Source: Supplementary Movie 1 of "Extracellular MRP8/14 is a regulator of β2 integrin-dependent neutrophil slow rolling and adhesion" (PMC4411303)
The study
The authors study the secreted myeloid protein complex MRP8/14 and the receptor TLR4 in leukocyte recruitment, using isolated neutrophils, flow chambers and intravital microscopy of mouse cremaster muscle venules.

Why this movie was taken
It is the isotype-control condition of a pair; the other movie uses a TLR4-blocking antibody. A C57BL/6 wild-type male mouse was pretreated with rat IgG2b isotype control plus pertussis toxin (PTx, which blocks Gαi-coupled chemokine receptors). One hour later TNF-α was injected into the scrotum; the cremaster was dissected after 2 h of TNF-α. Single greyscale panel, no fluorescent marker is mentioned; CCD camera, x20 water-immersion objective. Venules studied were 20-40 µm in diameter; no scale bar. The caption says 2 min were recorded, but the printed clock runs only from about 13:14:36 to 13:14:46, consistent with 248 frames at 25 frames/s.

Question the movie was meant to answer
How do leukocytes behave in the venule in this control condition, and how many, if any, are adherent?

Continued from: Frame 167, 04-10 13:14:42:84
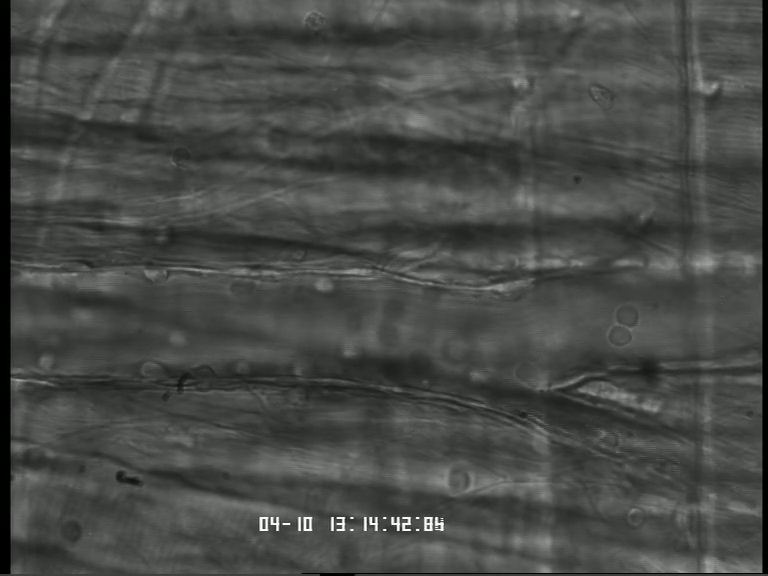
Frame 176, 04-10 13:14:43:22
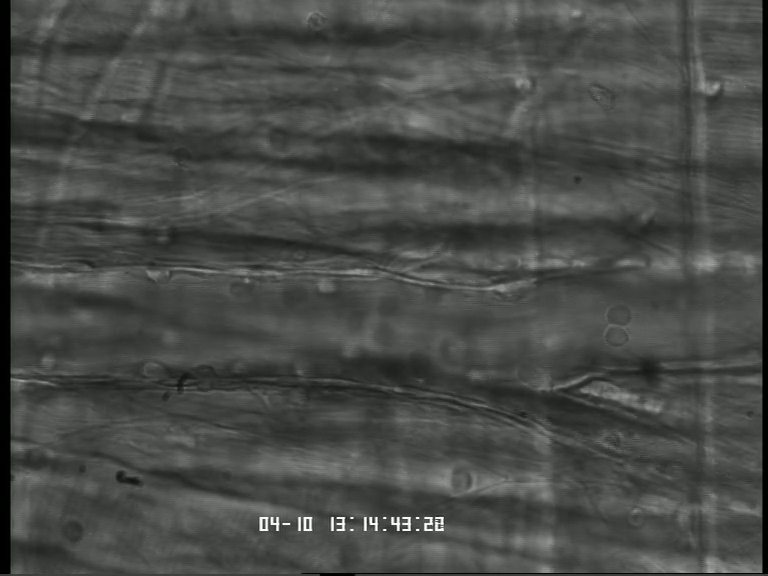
Rollers in several parts of the vessel now move faster together. In the branch beyond the wedge the trailing leukocyte moves trunkward by about 0.4 diameter in 0.36 s, fairly evenly, and the leader by nearly a quarter, roughly 8 and 5 µm/s on the same size assumption. At the same time two blurred rollers in the trunk and one on the wall continuous with the lower branch quicken, from about 1-6 to 4-10 µm/s. Because these cells sit on different walls and do not touch one another, a brief rise in flow is a likelier common cause than chance turnover of their separate bonds, though flow itself cannot be measured here.

The trailing cell has drawn level with its leader. They lie side by side across the flow with rims touching but not clearly overlapping, which makes rolling at clearly different heights less likely. Contact has stopped neither cell, and the path would fit passing or pivoting, so a bond between them remains unproven.

The wedge-tip leukocyte and the two on the trunk wall continuous with the lower branch move only with the tissue, even while the rollers quicken. After about 7 s, those wall cells remain candidates for Gαi-independent arrest, not an adherent count.

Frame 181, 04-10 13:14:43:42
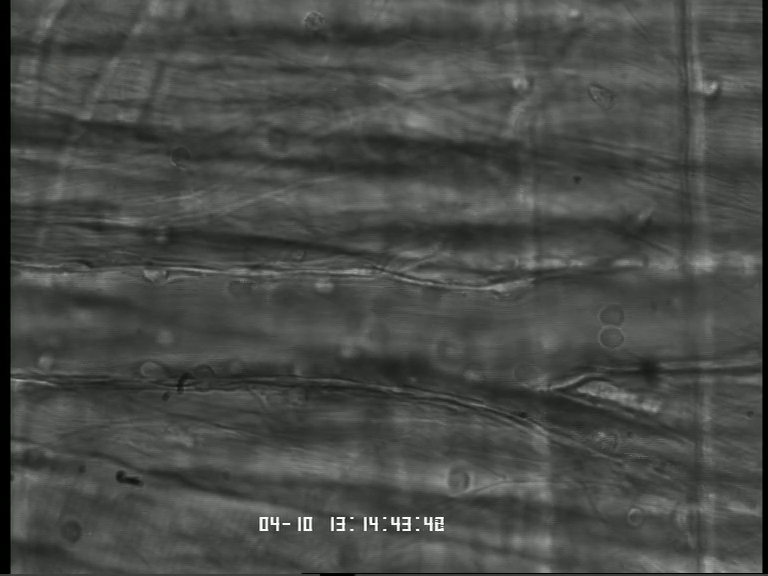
The endothelium now lets the paired leukocytes beyond the wedge roll at nearly the same pace. Over 0.20 s, after allowing for the tissue shift, each moves trunkward by about 0.10-0.15 diameter, or roughly 4-5 µm/s on the same size assumption, staying side by side with their rims touching. The earlier twofold speed difference has therefore not continued, at least for now. Similar bond turnover under shared flow could explain the match; so could mechanical contact or a bond between the cells, but so short an interval cannot separate these.

In the lower branch, a round cell close to the outer wall stays in place while streaks of flowing red cells cross it. It may be another held leukocyte, although the streaks blur its outline and it could lie just outside the lumen.

The wedge-tip leukocyte and the two wall candidates follow the tissue. After about 7.2 s, arrest remains plausible but unproven.

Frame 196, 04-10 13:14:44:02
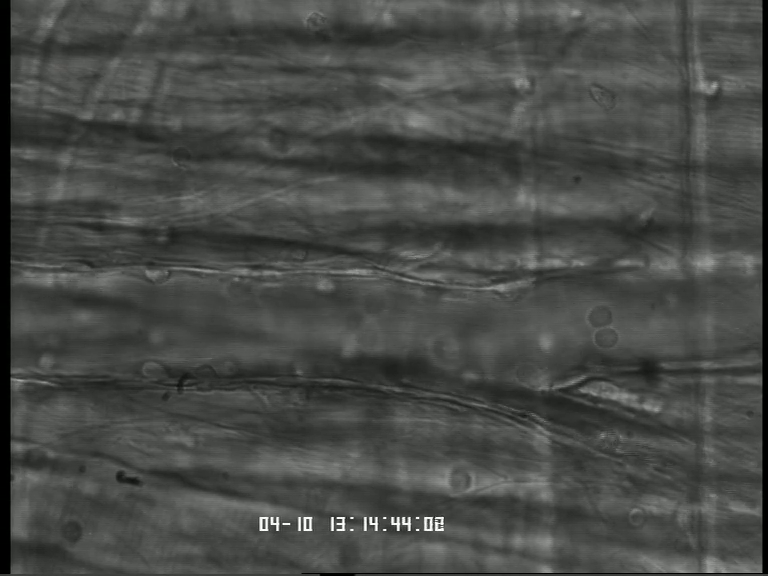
The endothelium again lets one leukocyte of the pair beyond the wedge roll ahead of the other, so the matched pace seen just before did not last. Over 0.60 s, allowing for a slight opposite tissue shift, the cell farther from the wedge draws in front, covering nearly half a diameter against just under a third for its partner: roughly 6 and 4 µm/s on the same size assumption. It is the former trailing cell and has now overtaken. Their rims still touch, and their centres stay about one diameter apart while the line between them turns, so the two move like a rotating doublet. Contact or a bond between them would do this; faster flow past the cell farther from the wedge-side wall would help turn the pair even without a bond.

On the trunk wall continuous with the lower branch, a blurred roller advances over a third of a diameter, about 4-5 µm/s, closing on one of the two held cells. Those two move only with the tissue. About 7.8 s of holding strengthens the case for arrest despite PTx, without giving an adherent count.

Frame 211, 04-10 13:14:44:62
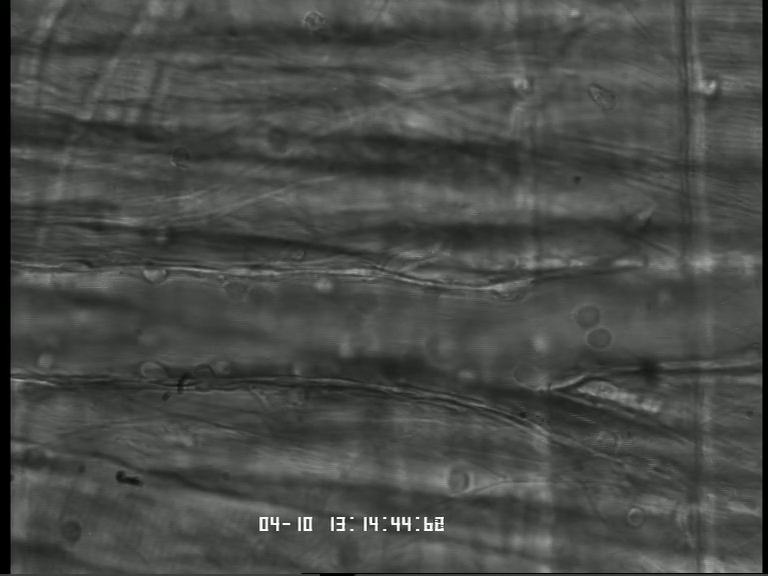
A roller is now slowed where it meets a held leukocyte. On the trunk wall continuous with the lower branch, the blurred roller reaches the nearer of the two held cells and its speed falls to under 2 µm/s, while the held cell stays put. The held cell probably blocks its path; chance bond formation there is also possible. On the facing wall, another out-of-focus roller similarly draws close to a very slow cell ahead and slows.

In the branch beyond the wedge, the cell farther from the wedge leads, rolling trunkward by about 0.4 diameter in 0.60 s against about a quarter for its partner, roughly 5 and 3 µm/s on the same size assumption. Their line of centres keeps turning while the distance between centres stays at one diameter, so contact is maintained. This favours mechanical coupling, by contact or a short tether, over two independent rollers, though it does not show a bond.

Near the wedge tip, a blurred bright cell that has come down the branch creeps on trunkward by about a quarter diameter. The two candidates on the trunk wall continuous with the lower branch still follow the tissue, after about 8.4 s, which keeps Gαi-independent arrest plausible.

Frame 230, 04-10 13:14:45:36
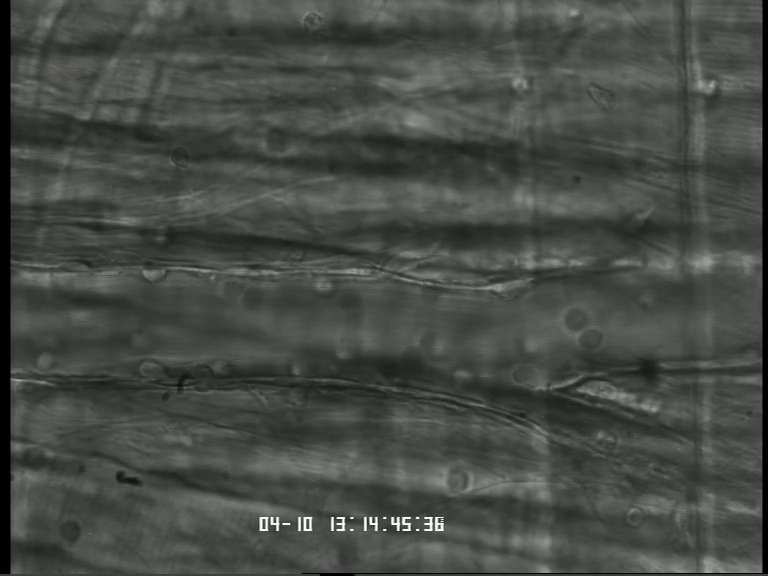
The endothelium keeps both paired leukocytes beyond the wedge rolling, with the leader still less firmly held. Over 0.76 s, after subtracting a slight tissue shift the same way, the leader moves trunkward by about 0.4 diameter and its partner by about 0.3, roughly 4 and 3 µm/s on the same size assumption. Both advance fairly evenly, which fits continuous selectin bond turnover with LFA-1 probably adding drag. Their line of centres turns a little more, and the distance between centres stays at one diameter with rims touching, so contact or a link between them remains a good explanation.

The blurred bright leukocyte near the wedge tip rolls trunkward by about 0.4 diameter, near 4 µm/s.

On the trunk wall continuous with the lower branch, the roller that reached a held cell now barely moves, at about 0.4 µm/s, while other rollers continue, so its stall probably comes from the contact. The two candidates themselves still move only with the tissue. About 9.1 s of holding strengthens the case for Gαi-independent arrest, but remains too brief for an adherent count.

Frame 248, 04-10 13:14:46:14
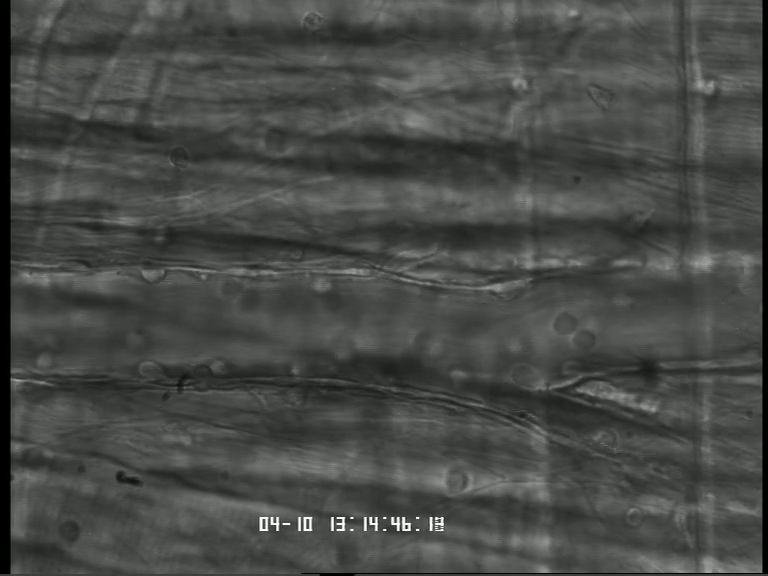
The endothelium keeps both leukocytes beyond the wedge rolling slowly, and the leader now swings partly around its partner. Over about 0.75 s the leader advances trunkward by about 0.4 diameter and its partner by about 0.2, roughly 4 and 2 µm/s on the same size assumption, while the tissue hardly shifts. Their line of centres turns again but the distance between centres does not grow, and the leader's path bends toward its partner's. Contact or a flexible tether may be shaping the motion, though flow alone remains possible.

Upstream in the same branch, a faint cell probably rolls trunkward by about one diameter, near 10 µm/s. On the trunk wall continuous with the lower branch, the roller stalled against a held cell has almost stopped.

The two candidates on that wall hold to the end, nearly 10 s, as does the wedge-tip cell, whose rear stays fixed at the apex. Adherence is conventionally scored after at least 30 s without movement (PMC3779083, PMC4227035), so this clip shows continued slow rolling and plausible arrest despite PTx, but gives no adherent count. Attributing either to MRP8/14–TLR4 needs the blocked movie.

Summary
TNF-α-activated endothelium of this cremaster venule holds leukocytes against flow that probably drains from the branches into the trunk, since every trackable roller moves that way. From other work, rolling on E-selectin makes neutrophils release MRP8/14, which acts on their own TLR4 to activate β2 integrins, slow rolling and promote adhesion (PMC11658764); PTx removes the Gαi chemokine input. Rolling is measurable from the first frames. Around 37:82–38:64 a roller on the trunk wall facing away from the fork met a held neighbour, slowed, climbed over it and ran on at about 25 µm/s, assuming 7–8 µm cells, before being braked from about 40:20. In the branch beyond the wedge two leukocytes rolled at about 2–9 µm/s; the trailing cell drew level by 43:22 and overtook. Between about 42:3 and 44:0 several separate rollers sped up together, which suggests a brief rise in flow. Two leukocytes on the trunk wall continuous with the lower branch moved only with the tissue throughout.

The wedge-tip leukocyte can be followed from start to end. Its rear stays fixed at the apex while its body leans about 2 µm trunkward, so it is held; its outer partner rolled away.

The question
The movie answers partly. In this control, most leukocytes that can be followed roll slowly and unevenly, and a few do not move. Two on the trunk wall continuous with the lower branch stay within about 0.3 µm of their places for nearly 10 s. The wedge-tip cell and the cell on the opposite wall, which was passed over but not displaced, are also held to within 1–2 µm. That makes four clear adhesion candidates; a fainter stationary cell farther along the first wall and one in the lower branch may be others. Scoring normally requires 30 s without movement (PMC3779083), so there is no firm adherent count. The TLR4-blocked companion clip, equally short, also contains leukocytes that keep their places throughout, so holding for 10 s does not by itself separate the conditions. No role for TLR4 can be assigned from this pair without counts over longer recordings and more venules.

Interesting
Rollers slowed where they reached held or very slow leukocytes: on both trunk walls, and one later escaped at several times its earlier speed. Held cells may act as obstacles that gather rollers, or lift them off their bonds. Confidence is high for the slowing and the escape, low for the cause. Test with longer high-speed recordings comparing speeds after encounters and without them, with and without blocking PSGL-1 or L-selectin.

The two rollers beyond the wedge touched from about 42:3 and turned through about 60 degrees with their centres one diameter apart. Contact or a short tether may couple them; a flow gradient across the branch could supply the turning. Confidence is high for the motion, low for a bond. Test by three-dimensional imaging with the same blockers.

The shared speed-up left the held cells unmoved. If it was a flow pulse, those cells resist a load that rollers do not. Confidence is moderate. Test by tracking microbeads alongside leukocytes.

